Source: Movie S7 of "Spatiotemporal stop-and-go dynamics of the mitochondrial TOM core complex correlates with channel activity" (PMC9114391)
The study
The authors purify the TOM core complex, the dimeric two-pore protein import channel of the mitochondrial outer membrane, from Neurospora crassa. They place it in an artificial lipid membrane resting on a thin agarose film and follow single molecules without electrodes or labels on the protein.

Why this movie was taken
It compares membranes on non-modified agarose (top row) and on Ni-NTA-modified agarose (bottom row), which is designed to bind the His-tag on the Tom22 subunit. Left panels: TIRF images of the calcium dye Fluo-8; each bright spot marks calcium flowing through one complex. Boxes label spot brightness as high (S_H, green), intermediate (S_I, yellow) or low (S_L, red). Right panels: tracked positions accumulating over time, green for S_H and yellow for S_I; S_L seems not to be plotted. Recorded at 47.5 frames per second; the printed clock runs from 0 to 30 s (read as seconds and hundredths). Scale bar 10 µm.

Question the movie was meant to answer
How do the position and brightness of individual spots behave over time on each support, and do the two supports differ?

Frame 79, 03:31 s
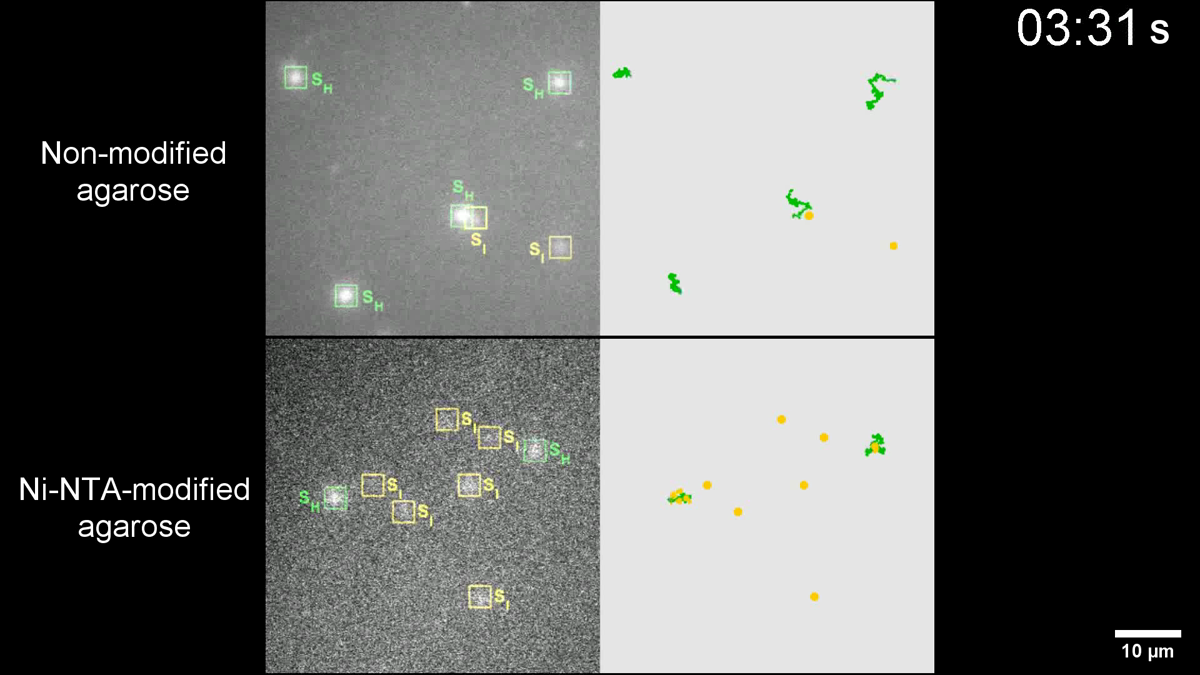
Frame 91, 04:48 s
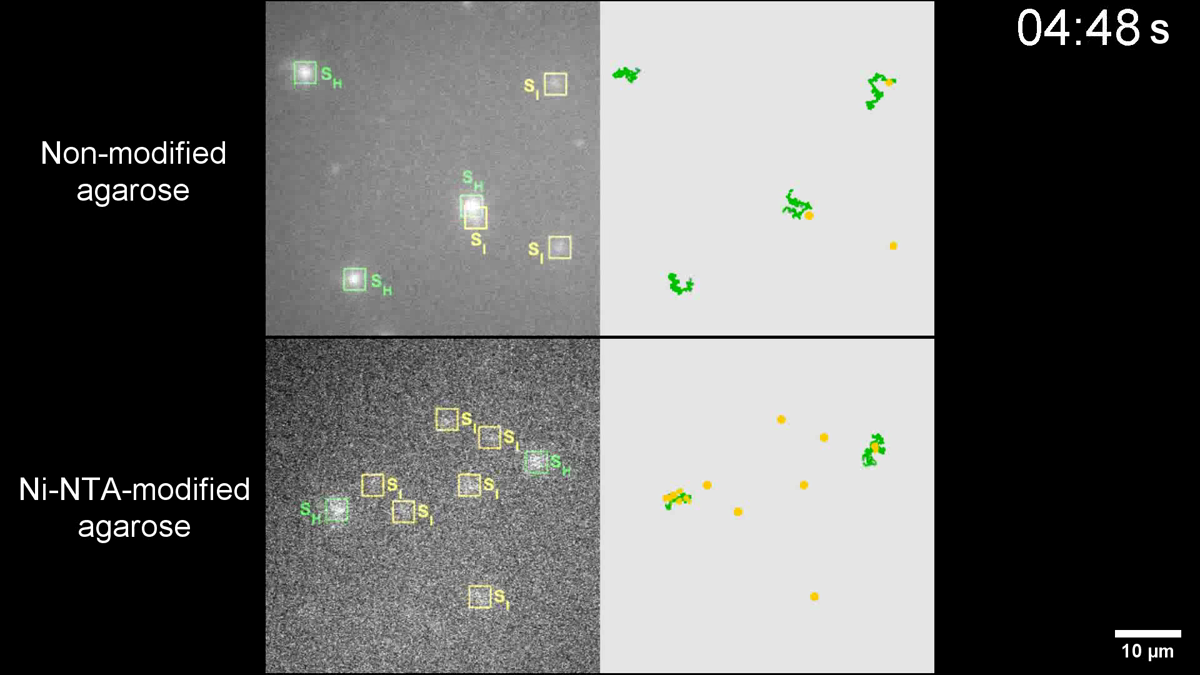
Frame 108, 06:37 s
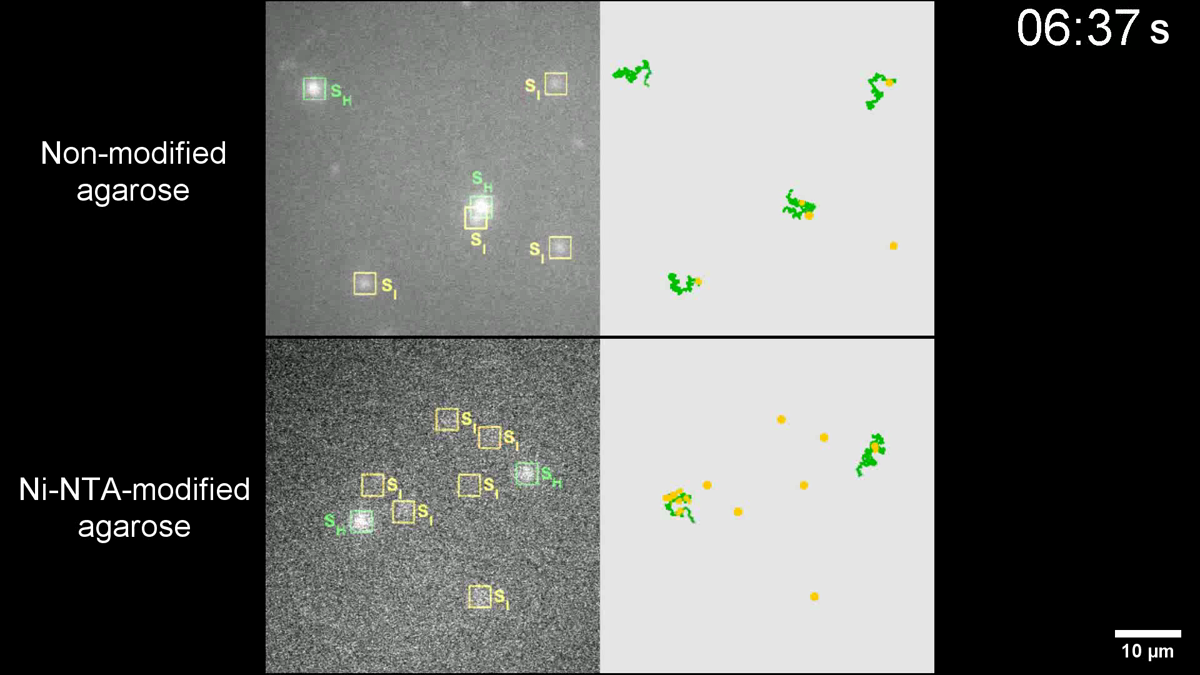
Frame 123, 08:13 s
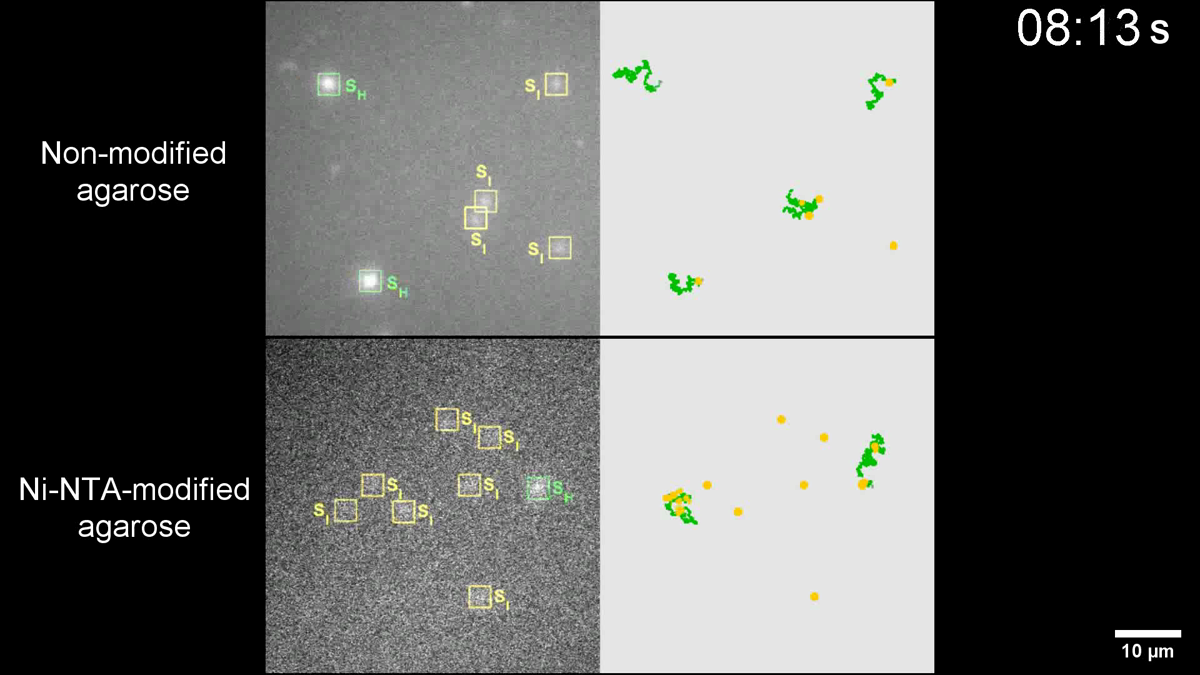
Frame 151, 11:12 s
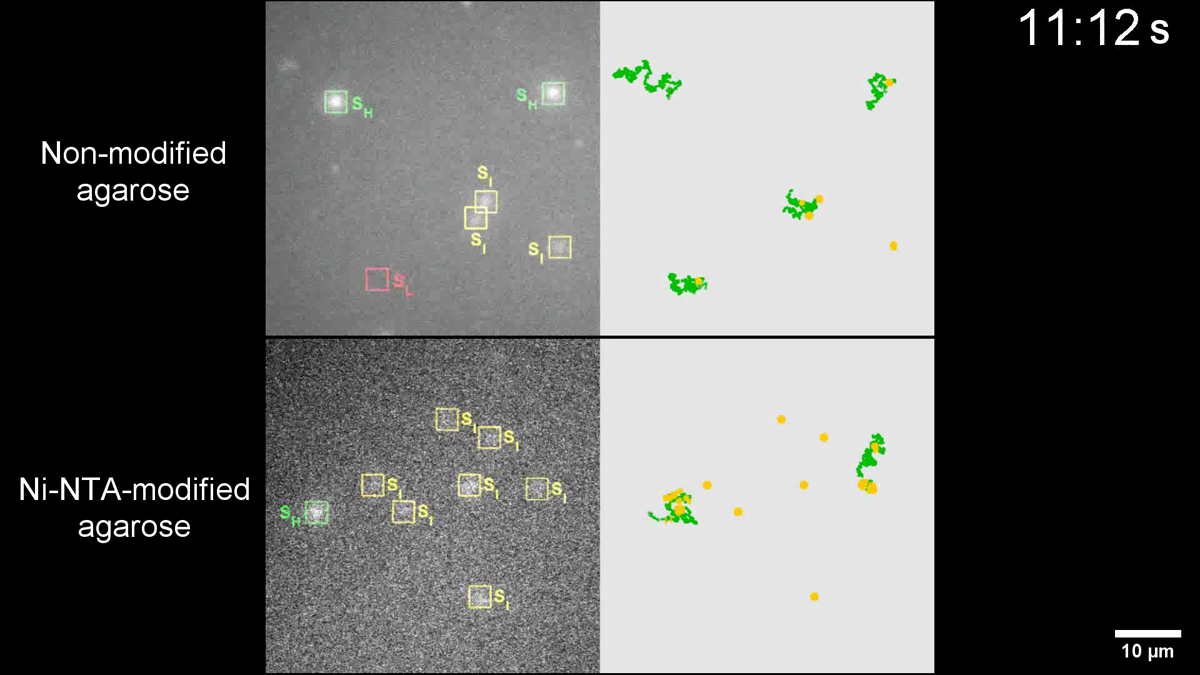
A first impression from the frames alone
Coupling is one-sided: complexes close without stopping, but held ones on plain agarose rarely stay fully open. Mobile complexes often read S_I or S_L for single 0.1 s frames and keep wandering. By contrast, held complexes on plain agarose that regain S_H leave within about 0.1 to 0.3 s (14:37, 20:30, 23:29). Inference: a hold imposes reduced conductance, whereas brief closure does not cause a hold, so spontaneous flicker and hold-linked S_I may be two different closed states sharing one brightness label. A Ni-NTA complex that paused while bright for about 1.3 s (10:47 to 12:10) is a counter-example, and dips limited to one frame could hide short stops.

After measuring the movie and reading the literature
Import pores can dim without a halt
Single mitochondrial import pores often dim very briefly while still drifting, but this flicker nearly vanishes in the one control movie where they cannot be caught by the gel, so the movies do not support two separate closed states.

The import pore is seen only through the calcium it passes, so a spot reports position and openness together. The first reader proposed an asymmetry: holding a complex dims it, but dimming does not hold it, perhaps because there are two closed states.

What speaks against it comes first. The decisive dwell-time test cannot be run on movies showing one frame per 0.107 s. The best available control goes the wrong way: with imidazole, which blocks capture by Ni-NTA, only 5 of 653 box-frames fell below half brightness, against 19 of 219 mobile frames on Ni-NTA and 21 of 561 on plain agarose. A flicker independent of the support should have persisted. The control is weak, being one dim movie with only bright spots boxed, and complex E on plain agarose flickers as rarely (1 of 163). Bright holds also exist: one on Ni-NTA and one of about a second on plain agarose in Movie S1.

What survives is narrower. Across 47 brief dips from seven tracked complexes, displacement matches uninterrupted diffusion (mean percentile 0.48); a full stop predicts 0.38 for 50 ms closures but 0.42 for 30 ms, so the shortest remain undecided. Of two closures long enough to watch, one complex (E) drifts about 6.5 px while faint, beyond all 60 simulated still spots (maximum 2.6 px); the other (D) stands still. Tom40 alone shows 0 of 2,037 such dips, so the dips are not an optical fault.

All six plain-agarose releases are gone within about 0.2 s of brightening, but ordinary diffusion covers 3.7 px per frame, so any freed complex would do so. Opening and release merely coincide at this sampling.

Two closed states are not shown. Brightness in brief dips overlaps that of holds, and one gate with tether-lengthened closure, or very brief catches, fits equally well.

The paper already holds most of this. It defines a class mobile in S_I, plots dense dips in moving molecules (Figs 2c, 4c, S3, S10), a held molecule bright for seconds (S9c), and describes the imidazole movie as constantly bright. In review the authors conceded the Movie 1 bright stop and spontaneous changes. Its S3 diffusion values within S_I (0.02 and 0.09 against 0.7) lean towards near-stops. Simulations opened in PMC12648644 support holding leading to narrowing, not flicker.

Verdict: imperfect coupling, 0.75; support-independent flicker, about 0.35; two closed states, 0.12.

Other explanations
1. Brief catches: most dips are very short holds in the same closed state. For: dips fall from 19/219 (Ni-NTA) and 21/561 (plain) to 5/653 with imidazole; D is still in its dip; the paper reads higher switching on Ni-NTA as more trapping. Against: displacement sits above the 50 ms stop model; E moves while dim. S8 is one movie, dimmer, recorded in 300 mM imidazole, with only S_H boxes drawn, so dimmed frames could be selected out; imidazole need not block plain agarose-like contacts. About 0.45.
2. One gate with ordinary two-pore switching whose closed time is lengthened by tethering; no second closed state. For: dip levels (2-70% of S_H) overlap held S_I (28-49%). Against: nothing decisive. About 0.6; overlaps with 1 and with the best explanation.
3. Optical artefact (focus, undulation, compression). Against: 0 of 2,037 Tom40 frames below half; neighbours stay bright during a dip. For: half-bright dips keep the S_H label. About 0.05.
4. Fast departure after opening is simply diffusion sampled at 0.107 s, 6 events. About 0.9 for that half of the claim.

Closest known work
Nearest: PMC9114391 (source, opened): same molecules; plots dips while mobile, mobile S_I (class II), bright-held exceptions and constant S_H with imidazole. Left as new: only the displacement-across-dip test, the resolved E event and a dip count against S8, all small.
PMC12648644 (opened in passages): simulations in which restraining the Tom22 tail narrows Tom40 and lowers cation flux by about 50%; supports hold-to-closure, does not address flicker or dwell times.
PMC10086847 (not opened): tracking plus optical recording of another pore; method relative.
PMC13695020 (not opened): AFM of TOM complexes.

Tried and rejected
Brightness to separate brief from held S_I: rejected, levels overlap and S_H nears saturation.
Release latency as a rule: rejected, one diffusion step explains it.
Complex C as a plain-agarose bright hold: rejected, radii 0.88-1.25 px lie within the null 0.79-1.22 and it overlaps C2.
Motion in E's 11.0-12.2 s S_L: rejected, spot invisible; it reappears within 1 px of its earlier hold, suggesting capture at the same site.
My first draft favoured independent flicker; the S8 count lowered that.
Not runnable: two-exponential dwell-time fit and independent dye tracking.

